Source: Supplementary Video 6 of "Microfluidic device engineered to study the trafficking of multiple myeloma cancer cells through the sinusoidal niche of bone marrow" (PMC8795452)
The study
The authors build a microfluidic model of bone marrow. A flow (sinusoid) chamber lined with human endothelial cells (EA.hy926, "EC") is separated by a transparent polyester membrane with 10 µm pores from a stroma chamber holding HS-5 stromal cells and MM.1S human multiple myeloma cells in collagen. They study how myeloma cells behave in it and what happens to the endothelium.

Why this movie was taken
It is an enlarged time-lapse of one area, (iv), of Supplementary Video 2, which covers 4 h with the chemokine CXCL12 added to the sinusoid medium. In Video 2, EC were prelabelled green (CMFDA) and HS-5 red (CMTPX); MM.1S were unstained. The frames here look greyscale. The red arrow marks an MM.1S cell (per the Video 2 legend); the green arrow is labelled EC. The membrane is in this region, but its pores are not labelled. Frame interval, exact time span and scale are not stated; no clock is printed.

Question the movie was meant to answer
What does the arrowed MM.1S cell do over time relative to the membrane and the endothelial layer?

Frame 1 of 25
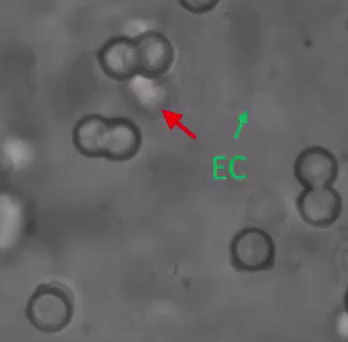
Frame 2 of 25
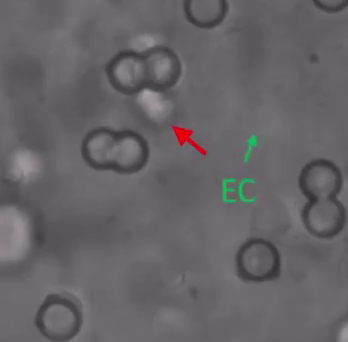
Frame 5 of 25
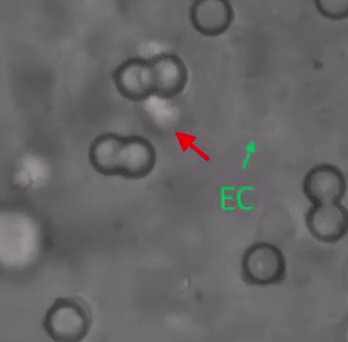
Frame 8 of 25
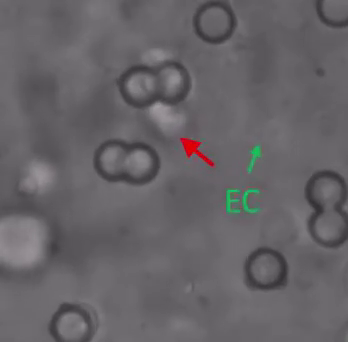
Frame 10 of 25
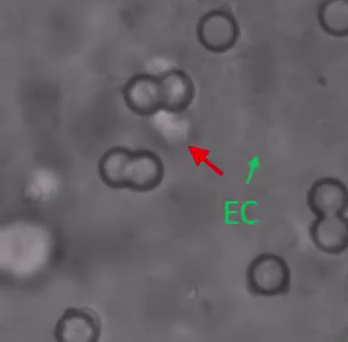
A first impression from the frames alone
Long docking, then loss of most of the cell body within one sampling step. Seen: the cell holds its shape and rim contact through frame 10. By frame 12 only a small cap is left at the notch (frame 11 repeats frame 10). The pores stay sharp, so a large focus change is unlikely. Per the notes, the wider view places the loss within one 10-min step. Inference: this looks like a long engagement phase followed by a threshold-like release and fast squeeze into the pore, not gradual crawling. Sudden rounding, detachment or break-up would look the same at this frame interval. The speed and the lack of visible pore filling are not explained by the background.

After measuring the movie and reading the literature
Myeloma cell collapses beside a pore
One myeloma cell said to slip through a membrane pore does vanish abruptly, but a second focal plane shows its smooth outline collapsing in one 10-minute step while granular material stays at the spot, so break-up is somewhat more likely than a fast squeeze through the pore, and neither is proven.

The movie is offered as a myeloma cell passing through a membrane hole. The first reader saw long docking, then sudden loss of the body, and proposed a threshold-like release and fast squeeze. What decides between passage and death, a nuclear label, death marker or z-stack, does not exist for this cell.

The loss is real, in one cell. After registration on the pores, the bright body is steady for frames 1-11 (28.7-32.7 grey levels above background), then falls to 20.7, 16.5 and 6.0, while a nearby bright body does not drop and pore sharpness is flat. The moved arrow hides part of the site later. Frame 11 nearly repeats frame 10 in this file, and the other enlargements show a similar near-repeat, so this file alone cannot set a 10-minute limit.

The wide colour movie shows the same cell in another focal plane with a clock. It has a sharp rim until 1:30, lying against a red-labelled stromal cell; at 1:40 the rim is gone and specks lie at the site until 4:00. Texture halves there in that step, the largest loss of 76 textured tiles (0.50; next 0.74).

Rim loss with residue favours break-up, but my check weakened this. The number of dark specks does not rise after the collapse (8-12 before, 6-12 after, 0-2 in background). They may be old contents of the cell or part of the stromal cell behind it. The two other arrowed cells at pores also vanish between frames and later show an outline at or in the pore, but they are out of focus in the wide movie, so a lack of residue there cannot be shown. The pores beside this cell show no step in brightness, though texture in the left one fades and returns. I give break-up about 50%, passage about 22%, stromal uptake or a stromal bleb 13%, detachment 12%.

The paper cites the movies in one sentence as confirming migration toward the endothelium, and I found no per-cell timing or fate; Figures 6 and 7 are end-point data. It reports no close myeloma-stromal contacts, whereas this cell touches or overlaps one in projection. Disassembly of dying leukocytes within minutes is already published, as is uptake of dying cells by marrow stromal cells.

What remains is a caution from one cell: disappearance beside a pore in brightfield does not by itself show egress. A nuclear label, a death marker and z-stacks every 30 s would decide it.

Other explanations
1. Fast squeeze through the pore (first reader; legend says transmigrating), about 22%. For: last remnant is at the notch, left-pore texture changes, and arrowed cells in Videos 4 and 5 also leave between frames. Against: no clear pore filling and no body seen to arrive elsewhere. The far side was not imaged in focus as far as I can tell.
2. Engulfment by, or flattening into, the red HS-5 cell, or the body being a bleb of that cell, about 13%. For: contact in projection; red minus green is 5.8-8.8 over the body before the loss; residual specks could be HS-5 contents. Against: wide-field red blur would give the same colour; the authors mark it as MM.1S.
3. Detachment or movement in z, about 12%. For: coarse sampling; specks need not have come from the body. Against: no out-of-focus body seen nearby afterwards.
4. Artefact, about 3%. Pore sharpness and control body are unchanged and two planes agree. The repeated frame 11 and the moved arrow affect timing and late values.

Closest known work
Nearest: PMC4490561 (opened), time-lapse DIC of apoptotic THP-1 monocytes and T cells breaking into beads and small bodies, with changes within 10 min. Same: a rounded leukocyte loses its form to small particles. Differs: induced death with markers, other cells. Left as new: at most one unstained example beside a pore in a marrow chip.
PMC12401683 (opened): uncleared apoptotic macrophages go on to membrane rupture; a possible end state, different cells.
PMC10349065 (opened): marrow stromal cells take up dying cells; relevant to rival 2, different targets.
PMC3164673 (opened): CXCL12 chemotaxis of myeloma lines as 3-h Transwell counts; no per-cell passage in the passages read.
PMC12384366 (abstract only): label-free imaging of rapid rupture in necrotic HeLa cells.

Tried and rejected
Focus change: not supported, pore sharpness flat. Field-wide change in Video 2: rejected, loss is local. First blob boxes misplaced (blob areas in a check, blob values): discarded, redone with a checked mask. Control box in a check held mostly background; tile ranking used instead. Speck count as proof of fragmentation: failed, no increase. Residue comparison with areas ii and iii: not testable, both out of focus in Video 2. Pore filling: no step in mean brightness, slow texture change in left pore, ambiguous. Drift did not settle whether Video 6 frame 12 is 1:40 or 1:50. Six literature searches gave no title or abstract on docked-then-abrupt pore passage of myeloma cells.

